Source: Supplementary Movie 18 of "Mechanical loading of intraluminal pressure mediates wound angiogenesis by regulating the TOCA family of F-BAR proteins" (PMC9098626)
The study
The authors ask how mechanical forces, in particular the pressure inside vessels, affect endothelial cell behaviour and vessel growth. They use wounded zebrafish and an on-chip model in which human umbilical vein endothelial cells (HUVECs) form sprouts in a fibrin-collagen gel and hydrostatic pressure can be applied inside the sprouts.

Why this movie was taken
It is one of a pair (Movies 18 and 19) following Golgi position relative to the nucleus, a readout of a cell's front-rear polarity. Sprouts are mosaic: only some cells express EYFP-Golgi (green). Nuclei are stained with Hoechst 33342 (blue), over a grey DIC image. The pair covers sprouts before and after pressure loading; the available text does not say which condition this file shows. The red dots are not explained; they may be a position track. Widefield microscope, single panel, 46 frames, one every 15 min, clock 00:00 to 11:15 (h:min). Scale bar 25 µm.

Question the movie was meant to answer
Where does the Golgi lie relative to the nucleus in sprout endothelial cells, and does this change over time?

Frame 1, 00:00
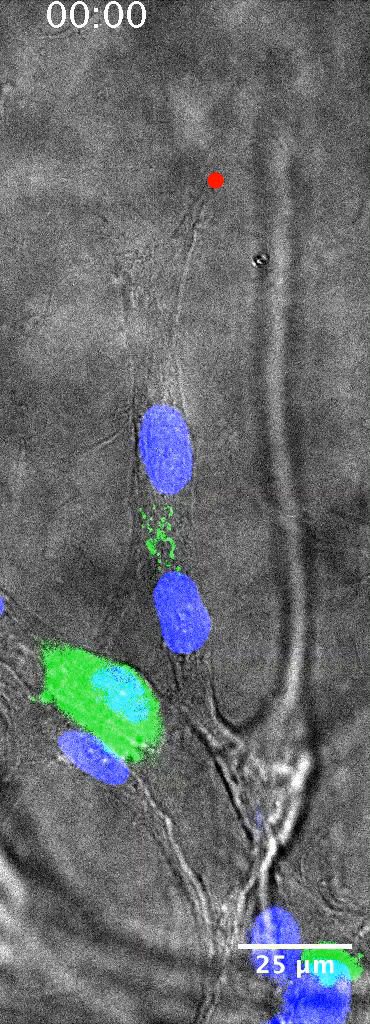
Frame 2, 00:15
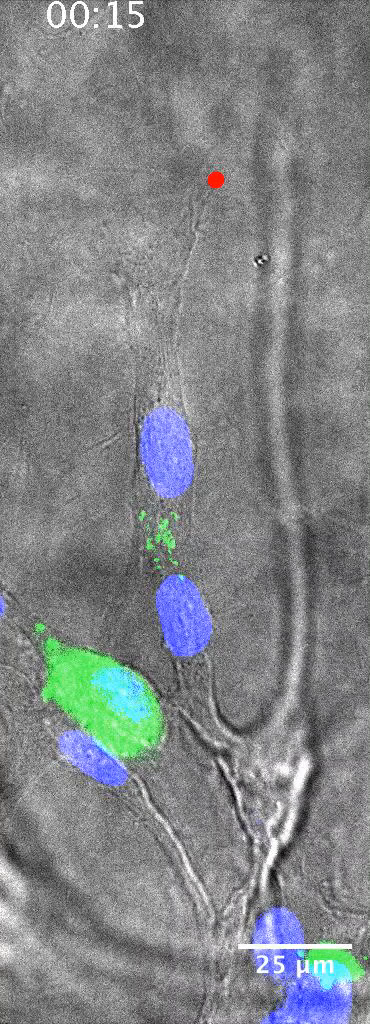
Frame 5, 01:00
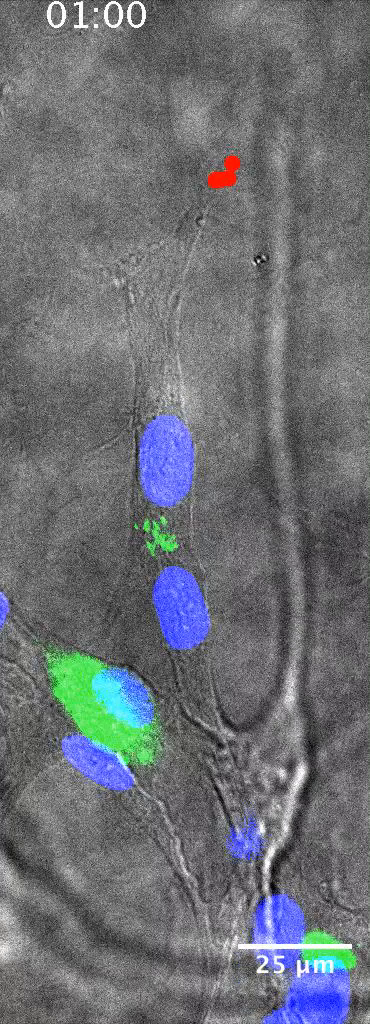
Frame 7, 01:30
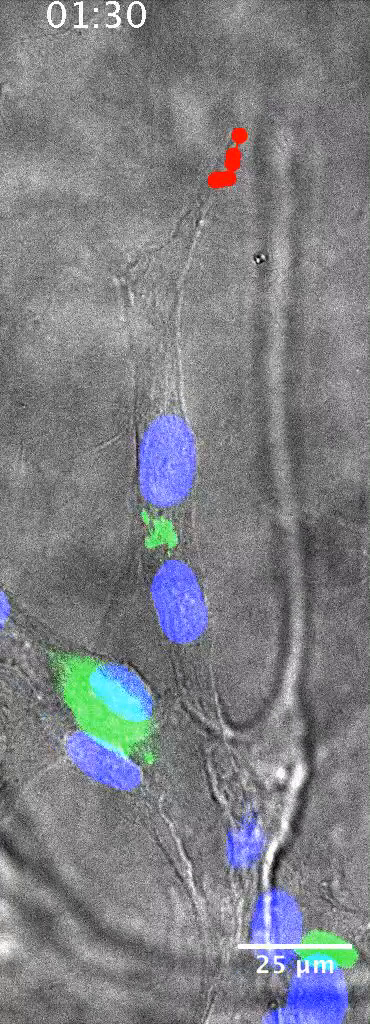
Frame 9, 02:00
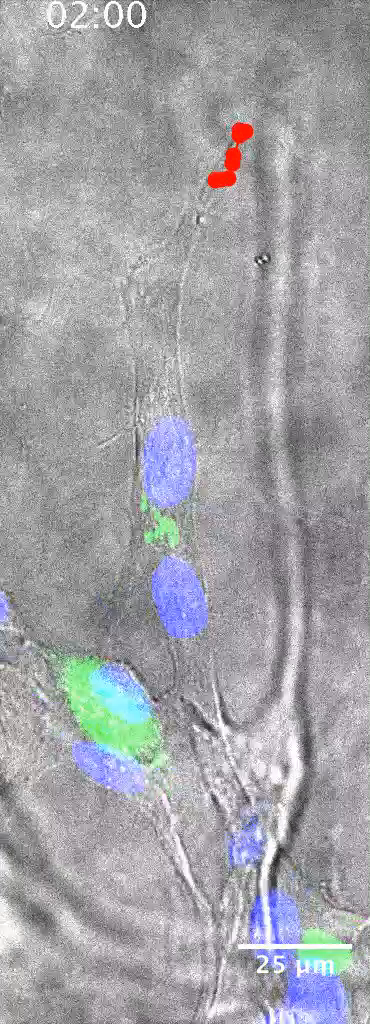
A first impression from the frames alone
The follower and the EYFP-Golgi speed up after contact with the leader instead of stalling. Seen: the EYFP-Golgi, which can be followed throughout, gains only about 8 µm in the 6 h before the nuclei abut, then about 28 µm in the 5.25 h after. The follower's nucleus shows the same trend less securely, roughly 14 µm then 21 µm, because Hoechst overlap blurs its outline late on. A static speck in the gel moves no more than about 1 µm, so drift does not explain the change. Established: contact with another cell often slows or redirects migrating cells (contact inhibition of locomotion). Inference: endothelial cells in a sprout may use a neighbour's body, junctions or already opened matrix channel as a track, so contact starts the fast phase of overtaking.

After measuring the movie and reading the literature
Rear cell overtakes, without a burst at contact
In one growing vessel sprout, a rear cell overtakes the cell in front; its Golgi moves much faster once alongside, but its nucleus shows no jump in speed when the two nuclei meet, so contact cannot be said to have sped the cell up.

First, what could not be tested. There is one overtaking event (1 of 1), no cell without a leader, no membrane or junction marker, and no depth. The claim that contact speeds the follower needs many traces aligned to first contact; neither Movie 19 (same sprout under pressure) nor Movie 20 (zebrafish) supplies them.

What is seen: in a sprout before pressure loading, a rear cell draws level with the front cell and slightly ahead. The quoted distances are right. Its Golgi gains 9 µm in 6 h, then 28 µm in 5.25 h; its nucleus 14 then 20.5 µm. Drift is under 1 µm, and two tracked neighbours do not speed up at the same time.

The nucleus, the better measure of where the cell is, does not speed up on meeting the leader. It moves at 1.9 µm/h for 4 h, 3.8 just before the nuclei abut, 3.1 for the next 2.5 h, and 4.4 thereafter. Its rear edge, read without any fit, agrees. Nor is nuclear abutment first contact: the Golgi starts 2 µm behind the leader's nucleus and reaches its level at about 2 h. The later nuclear rise is real in this trace, but the before/after test gives p 0.006-0.07 for a split chosen afterwards.

Most of the striking Golgi contrast, about 60%, is a change in its lead over its own nucleus: 16.5 µm, down to 11.3, up to 18.9. The Golgi is slow beside the leader's nucleus and shifts about 3 µm sideways, which suggests it is held up there. Against that, it is equally slow at 0-1 and 2-3 h, its length shows no clear squeezing, and in Movie 19 its lead falls from 18.8 to -4.6 µm with nothing ahead of it, albeit under pressure. The cause is untested.

Supplementary Fig. 9c shows this very cell and pairs Golgi with lower nucleus, so the Golgi is not the leader's. The paper uses it for forward polarity; I found no speeds or overtaking in the text, legends and review passages read.

The nearest paper, PMC6594931, already reports frequent overtaking in sprouts and infers acceleration when cells pass, in contrast to contact inhibition; PMC6119192 reports endothelial cells using each other as migratory substrates. What is left is one Golgi-nucleus offset trace in one cell. The finding is ordinary overtaking, with a Golgi movement that exaggerates the change in speed.

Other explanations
(a) Contact with the leader triggers faster migration (track, junctions or opened channel). For: higher late speed; passing acceleration inferred in PMC6594931. Against: no nuclear rise at abutment (3.8 before, 3.1 after); cells overlap hours earlier; no leader-free control. About 0.12.
(b) Golgi held up by the leader's nucleus, then released (my first reading, now narrowed). For: 0.7 µm/h stall beside that nucleus, about 3 µm sideways shift to the left before passing, offset 16.5 to 11.3 to 18.9 µm. Against: equally slow at 0-1 and 2-3 h; Golgi length shows no clear compression (7-11 µm from 0.5 to 7.5 h); no z data; in Movie 19 the offset falls from 18.8 to -4.6 µm with no nucleus ahead of the Golgi, although under pressure. About 0.2 as the cause of the offset change; it can coexist with the best explanation.
(c) Pure speed fluctuation. For: hourly nuclear speed ranges 1.1-5.3 µm/h; p up to 0.07. Against: Golgi p 0.03 or less. About 0.1.
(d) Leader's Golgi flipping: Supplementary Fig. 9c pairs the Golgi with the lower nucleus in all six pre-pressure panels. About 0.02.
(e) Drift, repeated frames: rejected. Hoechst overlap: rear edge visible to about 9.5 h; later positions rest on the fit.

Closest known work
Nearest: PMC6594931 (opened), mouse aortic sprouts, 139 tracked trajectories: overtaking is frequent; the fitted attractive force at about 8-30 µm 'may reflect contact-dependent acceleration', with 'accelerated cell movement when passing each other' for a forward and a U-turn cell; contrasted with contact inhibition of locomotion. Same: one cell passes another, idea of faster passing. Differs: mouse, nuclei only, fitted forces; here the leader only creeps back (7 µm in 11 h). Left as new: only the Golgi-nucleus offset trace in 1 cell.
PMC6119192 (opened): endothelial cells use each other as migratory substrates through VE-cadherin. Same proposed track; no speed before and after contact.
PMC4654812 (opened): overtaking as a side effect of sprouting, experimental intervals about 4-15 h. Simulation, no Golgi.
PMC6373915 (opened in part): live tracking of Golgi relative to nucleus in mouse fibroblasts; method precedent, substrate change rather than overtaking.
PMC5161303 (search result only): walking past is a known outcome of collisions on lines.

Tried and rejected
Earlier version of this report called the Golgi stall a hold-up by the leader's nucleus at 0.7; hourly speeds, Golgi length and Movie 19 do not bear that out, so it is now a rival. It also gave the offset share as 40%; the right figure is about 60%. One-component nuclear segmentation failed after frame 22, so two ellipses were fitted and checked against the rear edge. Two speck trackers failed before a check. Drift, repeated frames, leader-owned Golgi and a shared speed-up were rejected.

